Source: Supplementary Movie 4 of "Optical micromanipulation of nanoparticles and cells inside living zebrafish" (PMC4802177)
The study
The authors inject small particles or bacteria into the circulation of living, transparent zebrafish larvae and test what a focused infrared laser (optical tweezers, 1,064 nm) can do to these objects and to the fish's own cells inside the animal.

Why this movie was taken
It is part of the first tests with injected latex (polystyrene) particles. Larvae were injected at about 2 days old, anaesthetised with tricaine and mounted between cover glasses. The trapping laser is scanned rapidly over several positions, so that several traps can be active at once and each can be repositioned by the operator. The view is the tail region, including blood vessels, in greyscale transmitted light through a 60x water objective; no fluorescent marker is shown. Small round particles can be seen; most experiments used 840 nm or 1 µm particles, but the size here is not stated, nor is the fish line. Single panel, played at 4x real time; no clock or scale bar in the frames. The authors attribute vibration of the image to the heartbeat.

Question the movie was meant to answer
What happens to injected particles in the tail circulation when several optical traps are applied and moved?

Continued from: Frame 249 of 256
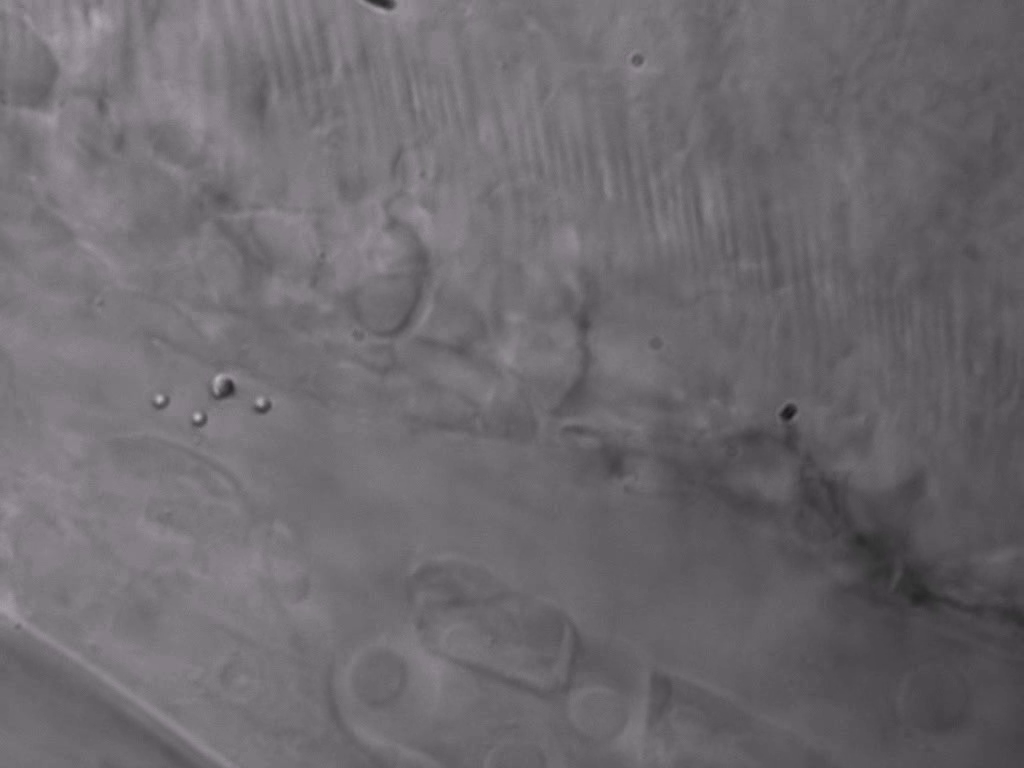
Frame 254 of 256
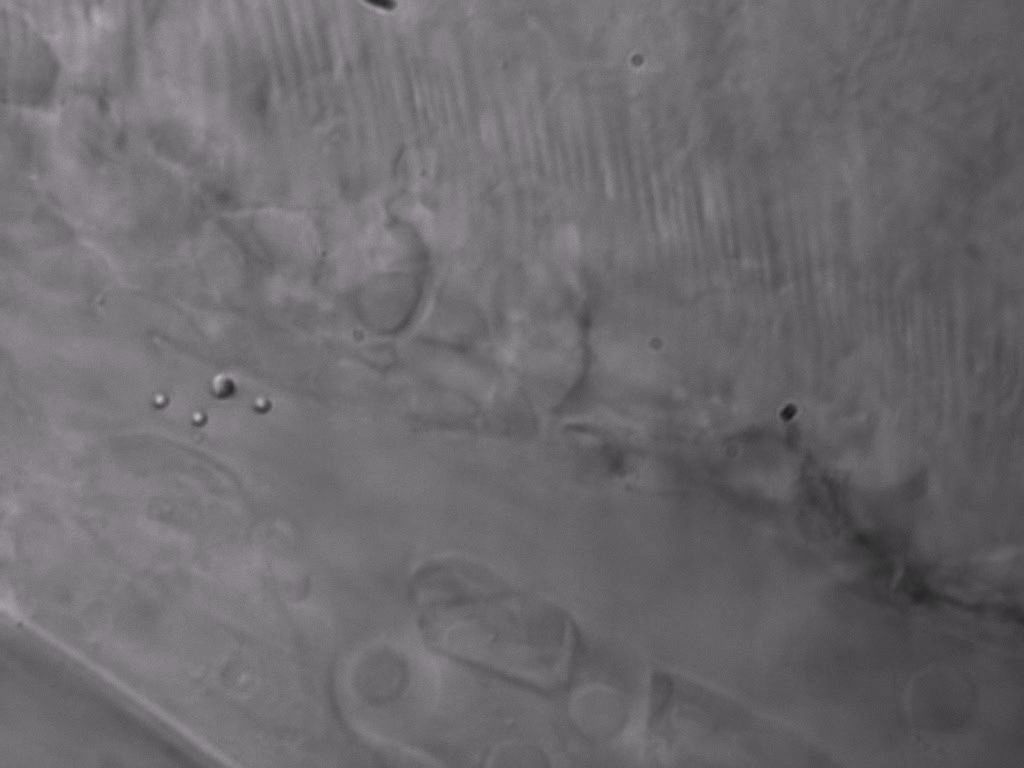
The traps hold all four beads in the compact arrangement the operator has built, and no bead is repositioned. The tissue first shifts slightly farther away from the muscle, then swings back by about a fifth of a bead's width. The recently moved end bead stays within a few hundredths of its width, as do its small neighbours. This supports an operator correction for its last step, rather than the wall carrying it.

The large bead stays in place while the crescent along its lower edge sharpens into a small bright spot, then fades as the tissue swings back. The shading has changed at similar extremes of the tissue's swing before, so slight rocking or depth changes coupled to the tail's movement, or refraction by the moving tissue, would explain it. Two or more particles sharing the trap could look this way, but so could one uneven particle, so the pair remains unproven.

Blood still creeps: the large out-of-focus cell advances about a tenth of its width away from the beads, while the channel cells mostly just ride with the tissue. Holding the beads therefore requires little force, and the vessel walls keep their shape.

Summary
In the tail of a zebrafish larva, plasma drag, vessel-wall adhesion and optical forces compete for each bead. Timing is by frame, as there is no clock, and each image is shown for about three frames. Early on (frames 1–15), blood cells move along the smooth strip, probably a vein, and round a curved side channel that joins it. Two beads stay fixed while the tissue around them wobbles and drifts. From a loose group of particles, one bead is separated and parked (frames 29–35), then abruptly becomes brighter and wider (frame 50), and a third bead is caught (frame 53). The large bead is carried about thirteen small-bead widths against the blood flow (frames 68–89), becoming slightly wider on the way. Beads are then repositioned separately: the end bead (105–110), the middle bead (117–125), the large bead (132–140), two small beads in turn (150–158, 171–176, 185–191), the large bead again (198–206), and two small beads (219–227 and 245–248). They finish as a compact group. Blood slows from about frame 150, is nearly still by about frame 198, and still creeps at the end. The vessel walls show no obvious lasting distortion.

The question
Several traps probably gather beads, hold them against flow and tissue movement, and reposition them separately within the lumen. Selective moves with still neighbours show this best, for example at frames 105–110, 117–125, 171–176, 219–225 and 245. Holding is shown from the start: over the movie the tissue drifts by about one small-bead width, with swings of up to about 0.4 of a width, while parked beads stay in place to within a few hundredths of a width. That argues against firm attachment to the wall. The journey at frames 68–89, opposite to a speck drifting in the blood, is the best sign that a trap overcomes drag.

The movie answers the question clearly for selective steering, but only partly for trapping strength. The lasers are invisible, real speeds and forces cannot be read, late flow was weak, and no trap was seen switched off to release a bead. The large bead is probably a cluster of two or more particles, because it began with a small bead's size and grew in steps, but its members were never clearly resolved.

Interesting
Blood nearly stalls late, although the tissue's regular wobble, probably driven by the heartbeat, continues. The heart may still beat while blood bypasses this segment; anaesthesia, mounting pressure, beads or laser heating could contribute. I am fairly sure of the slowing, not of its cause. Heart rate and labelled red cells could be tracked with the laser off, on and without beads.

Beads remain movable late, even though macrophages and scavenger endothelial cells in the caudal vein of zebrafish embryos dominate the clearance of injected nanoparticles [PMC9665412]. Uptake may be slow for these larger beads, or trapping may limit wall contact. Late mobility is clear; the explanation is a guess. Beads could be held against labelled endothelium for set times, then pulled away, comparing coatings or stabilin-2 mutants.

Cells in the side channel and main strip move in opposite directions early on, and both slow down later. The simplest reading is a plexus branch that bends round to drain into the main vessel, so opposite directions need not mean reversed pressure. Confidence is moderate, because few cells were matched. Fast imaging with endothelial and red-cell reporters would map the connections and flow.

